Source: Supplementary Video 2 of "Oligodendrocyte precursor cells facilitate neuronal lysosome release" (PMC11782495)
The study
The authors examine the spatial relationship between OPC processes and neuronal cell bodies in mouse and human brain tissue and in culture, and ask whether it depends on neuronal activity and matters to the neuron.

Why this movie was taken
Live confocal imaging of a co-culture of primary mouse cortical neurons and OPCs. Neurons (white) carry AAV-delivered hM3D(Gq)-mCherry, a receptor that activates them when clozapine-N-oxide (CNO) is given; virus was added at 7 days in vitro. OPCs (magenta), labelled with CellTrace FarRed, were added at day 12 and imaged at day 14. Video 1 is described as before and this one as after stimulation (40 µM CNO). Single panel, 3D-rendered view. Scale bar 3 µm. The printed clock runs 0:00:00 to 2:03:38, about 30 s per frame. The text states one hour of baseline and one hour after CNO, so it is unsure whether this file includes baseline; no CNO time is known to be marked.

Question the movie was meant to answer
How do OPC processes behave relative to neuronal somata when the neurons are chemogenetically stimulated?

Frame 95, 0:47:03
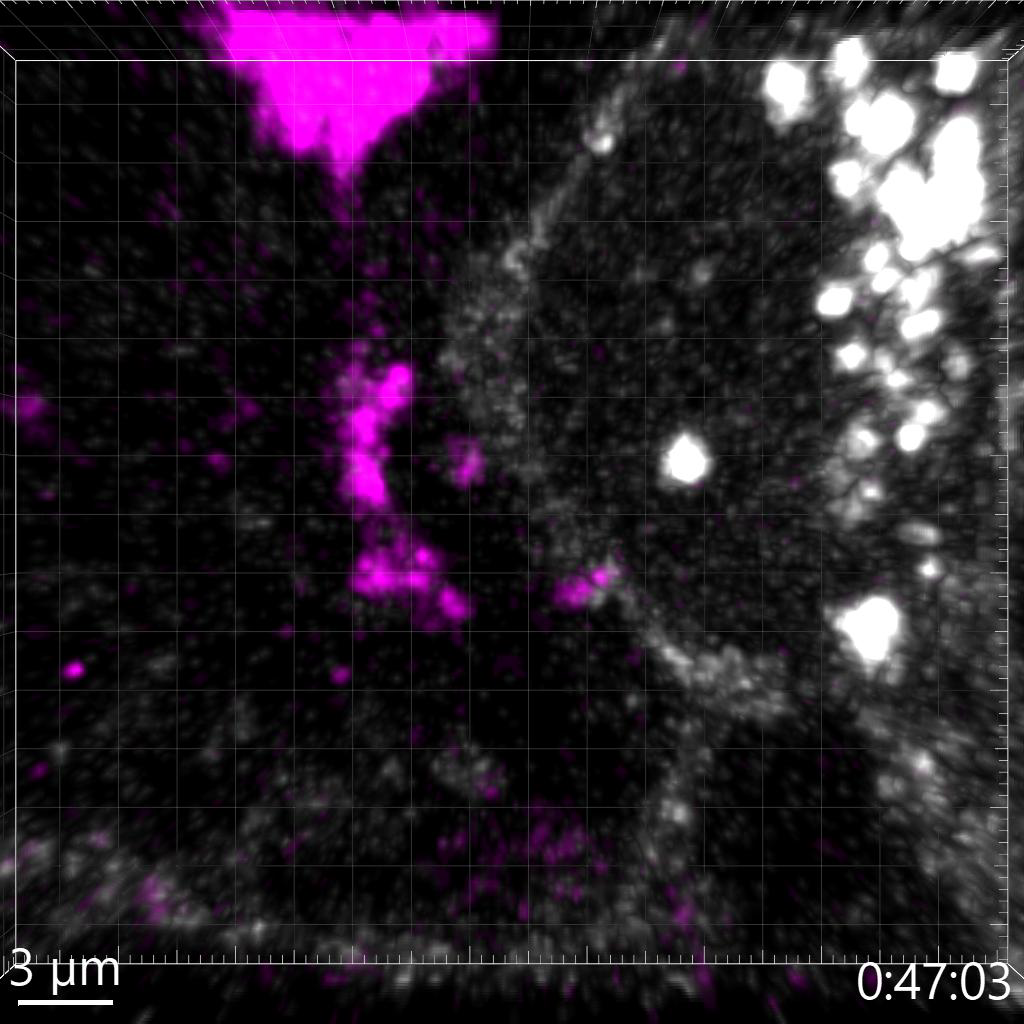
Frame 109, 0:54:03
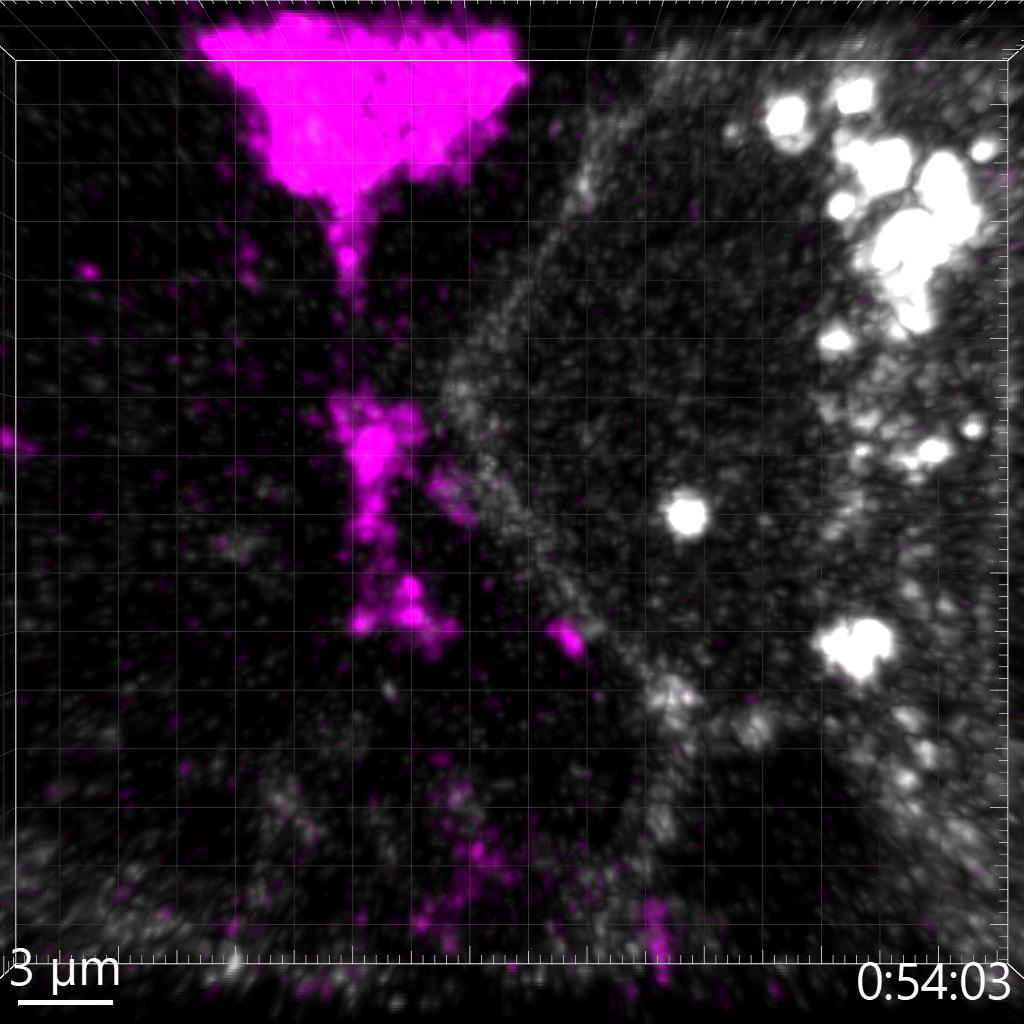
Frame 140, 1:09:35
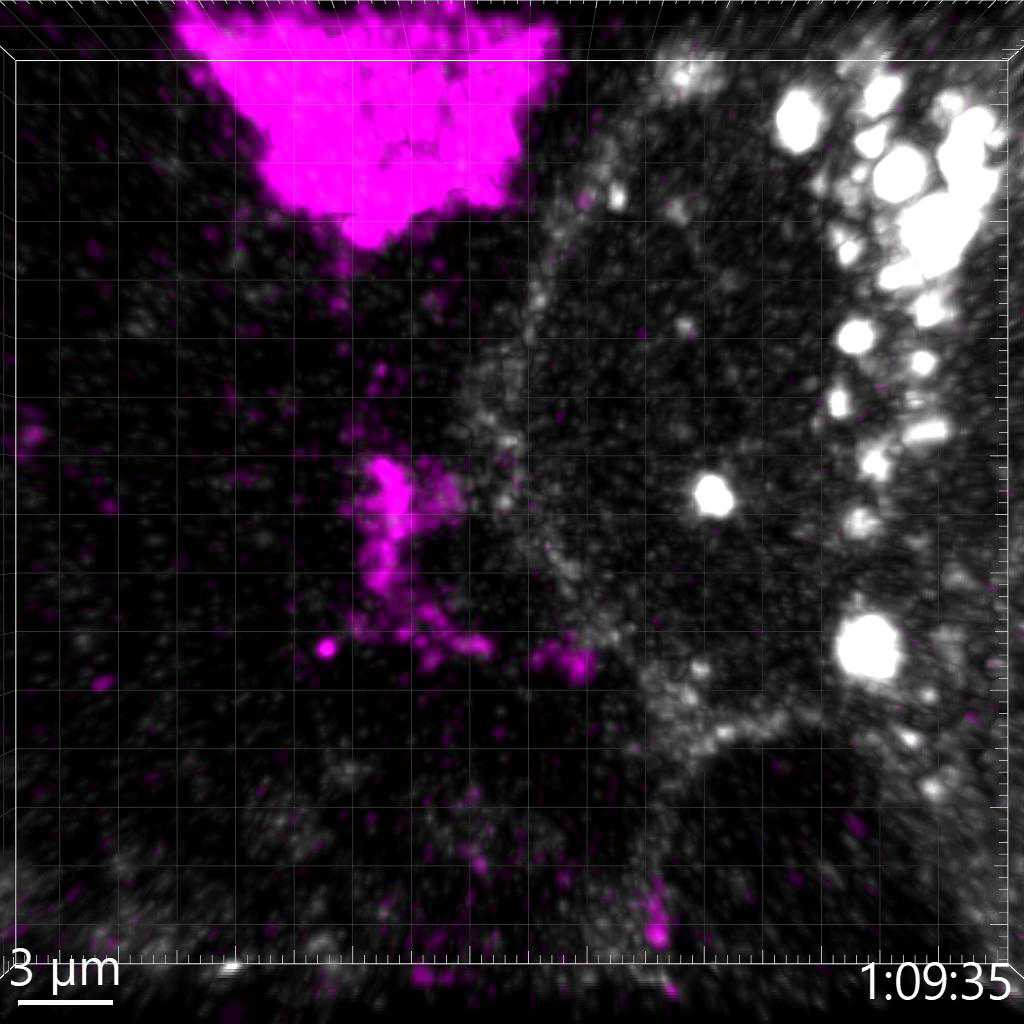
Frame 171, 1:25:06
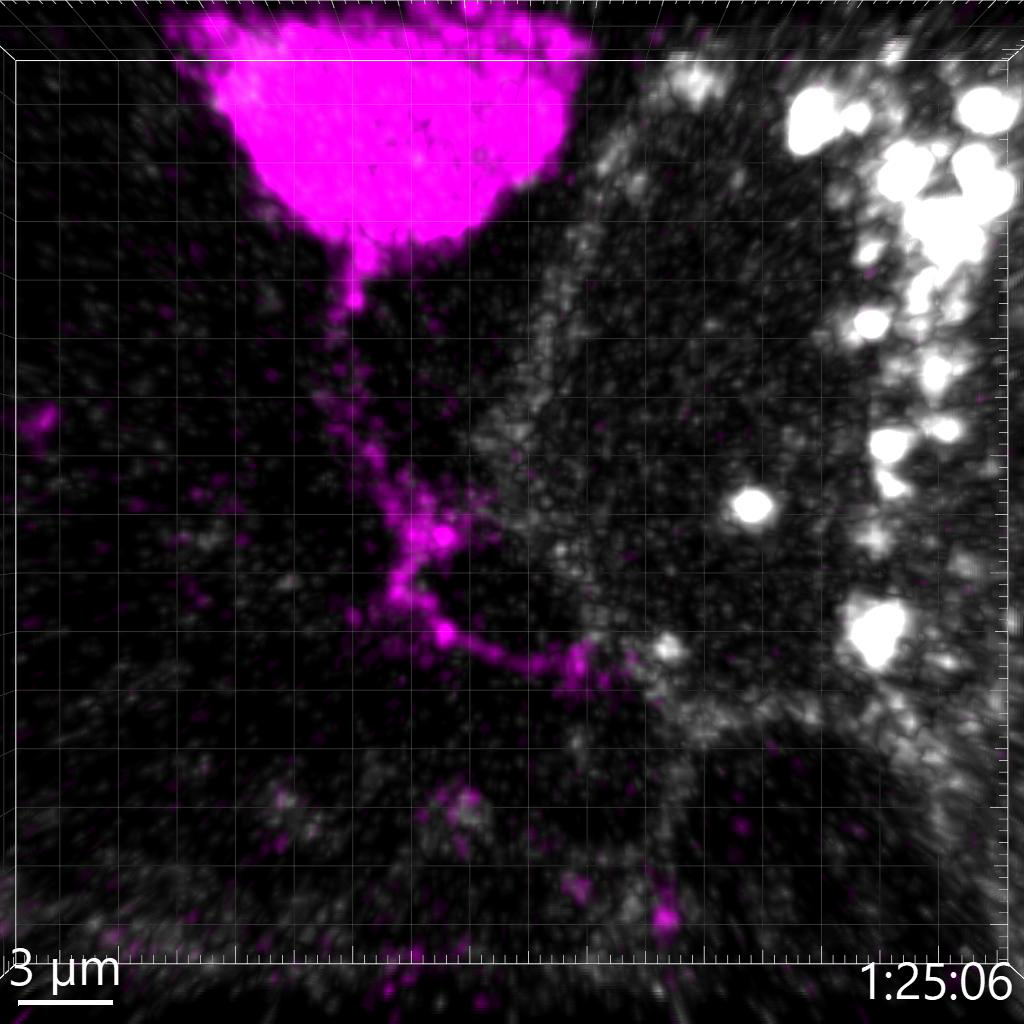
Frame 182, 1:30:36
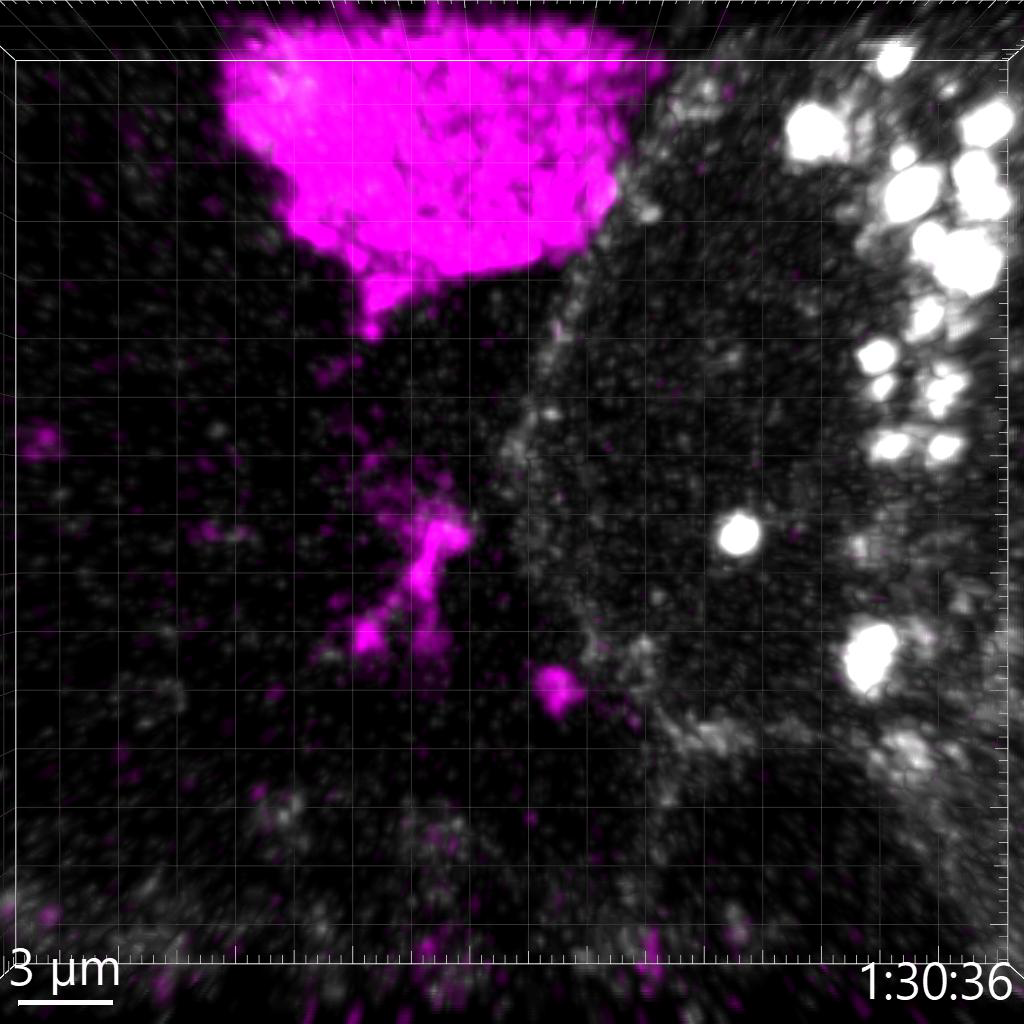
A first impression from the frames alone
The soma becomes pointed, and the point stays opposite the OPC spur as both move along the cell. Seen: the rounded soma edge becomes angular, and its corner sits roughly 1-2 µm from the shaft's spur and faint patch from about 0:42. Judged by eye, corner and spur both shift a few micrometres toward the emerging neurite over the next 45 minutes. After the spur loses its foothold, the edge looks rounder again (frames 198-213). Inference: a dim OPC side process might adhere there and hold the neuronal membrane while the rest of the edge draws back, so the contact would be mechanical. Alternatively the neuron rotates and the corner's position is coincidence, since the neuron and OPC also drift downward together.

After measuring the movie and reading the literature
Neuron edge sharpens, then rounds, beside glial cell
In one cultured neuron filmed once, the rounded edge became angular while a glial precursor cell moved in beside it and rounded again after a small glial spur drew apart from it; whether the spur held the edge, the glial cell body pressed on it, or the neuron turned is untested.

The test that would separate the explanations, cutting the spur or imaging more cells with two membrane labels, cannot be done from this file; the tracking test that could be run did not favour the spur. Everything below is one neuron, one OPC and one episode.

Seen. The neuron's traced edge sharpens from a bend of about 30° (frames 1-80) to 49±6° (frames 100-176) and returns to 29° after frame 200. Video 1, apparently the same cell before CNO, is mostly rounded, though its noisier trace reaches 46°. The corner shifts about 5 µm toward the neurite after drift subtraction; the OPC spur shifts about 4 µm and the OPC soma front about 3.5 µm.

The claim that the corner stays opposite the spur is only loosely true. The spur is about 2 µm below it; corner position follows the OPC soma as well as the spur (r 0.92 and 0.93), with no short-term coupling to either; the slide began before frame 85. Over the movie the flank retreats about 7 µm as the OPC soma moves in. Pressure from that soma could leave a corner, but a dark gap persisted until about frame 170 and the edge became rounder after contact.

Is the spur a tether? Untested. In favour, OPC signal abuts the bulging edge, and between frames 173 and 177 the edge at the spur row falls back faster than rows above, while the edge below moves outward. Against, the spur usually sat 0.4-1 µm away, the recoil ranges from 0.5 to 1.5 µm with method and is not unusual among edge steps, the spur tip itself retracts at frames 177-178, and OPC soma contact occurs at the same moment.

A neuron-coloured spot sits on the spur tip after separation in 6 of 6 sampled windows, brighter than any background spot in those windows. Earlier it is no clearer than background, some signal was there by frames 100-107, and it brightens long after separation. Bleed-through looks unlikely; its origin is unknown.

The paper shows this cell in Fig. 1K and counts nearby OPC spots; no comment on shape or retained material was found in what I read. The nearest opened paper, on zebrafish ganglia, already links glial arrangement to neuron soma shape; only the OPC setting is left as new.

Verdict: shape change confirmed in one cell; specific tracking of the spur not shown; cause undecided.

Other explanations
1) OPC soma or an unlabelled part of it flattens the upper flank (about 35% as sole cause). For: corner and OPC front march together (r 0.92, separation 5.7±0.7 µm). Against: 1-4 µm dark gap until about f170; bend is larger when the OPC gap is larger (r +0.48, f85-244), and the edge gets rounder after contact. Bend does fall as the spur gap widens (r -0.58), but both series trend slowly, so neither correlation decides.
2) Rotation, or a tilted ridge crossing a coarse z-slab (about 20%). For: rim at the corner broad and dim; organelles move differently from background; a focus or brightness proxy declines slowly through the release. Against: internal spots hardly shift in x during it.
3) Tracing artefact: rejected for the shape (visible by eye and in 7-frame means), not rejected for the recoil size.
4) CNO-driven change in the neuron alone: untestable here (about 10%).
White spot on the spur: nearby varicosity, debris, autofluorescent OPC organelle, or transferred neuronal material. Bleed-through disfavoured (shaft about 9, saturated OPC soma 8-12), not excluded.

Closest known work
Nearest: PMC6098834 (opened, passages): zebrafish DRG neurons change soma shape and position with glial ensheathment and its loss. Same: soma shape changes with glial arrangement. Differs: PNS, wrapping glia, ablation tests. Left as new: only the OPC setting and a single transient corner, n = 1.
PMC9616887 (opened, passages): filopodia pull epithelial vertices, which retract on detachment. Same pull-release logic, with force evidence and many events lacking here.
PMC12782555 (opened, passages): reactive microglia translocate to and envelop neuronal somata; no corner or tether in passages read.
PMC11782495 (opened; source): more OPC-soma contacts after CNO; same cell.
PMC9889886 (abstract opening only): OPCs ingest axons. PMC5964317 (abstract opening only): microglial trogocytosis. Leads for the white spot, not tests.

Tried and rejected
Corner-spur correlation as evidence of tethering: OPC front does equally well, short-term coupling near zero. Stage drift as the cause of corner motion: rejected with three references. Abrupt recoil as unique: not upheld; threshold-dependent, about 1.7% of steps larger. 'White spot absent before f120' (my first draft, from the tip average): withdrawn, since a check finds weak white in the nearby patch at f100-107. The white-spot comparison takes a maximum inside the process against maxima off it, in windows I chose; not a blinded test. First trace latched onto organelles and was replaced; one drift run crashed. Corner position in f1-80 and f193-245 unreliable because the outline is round.

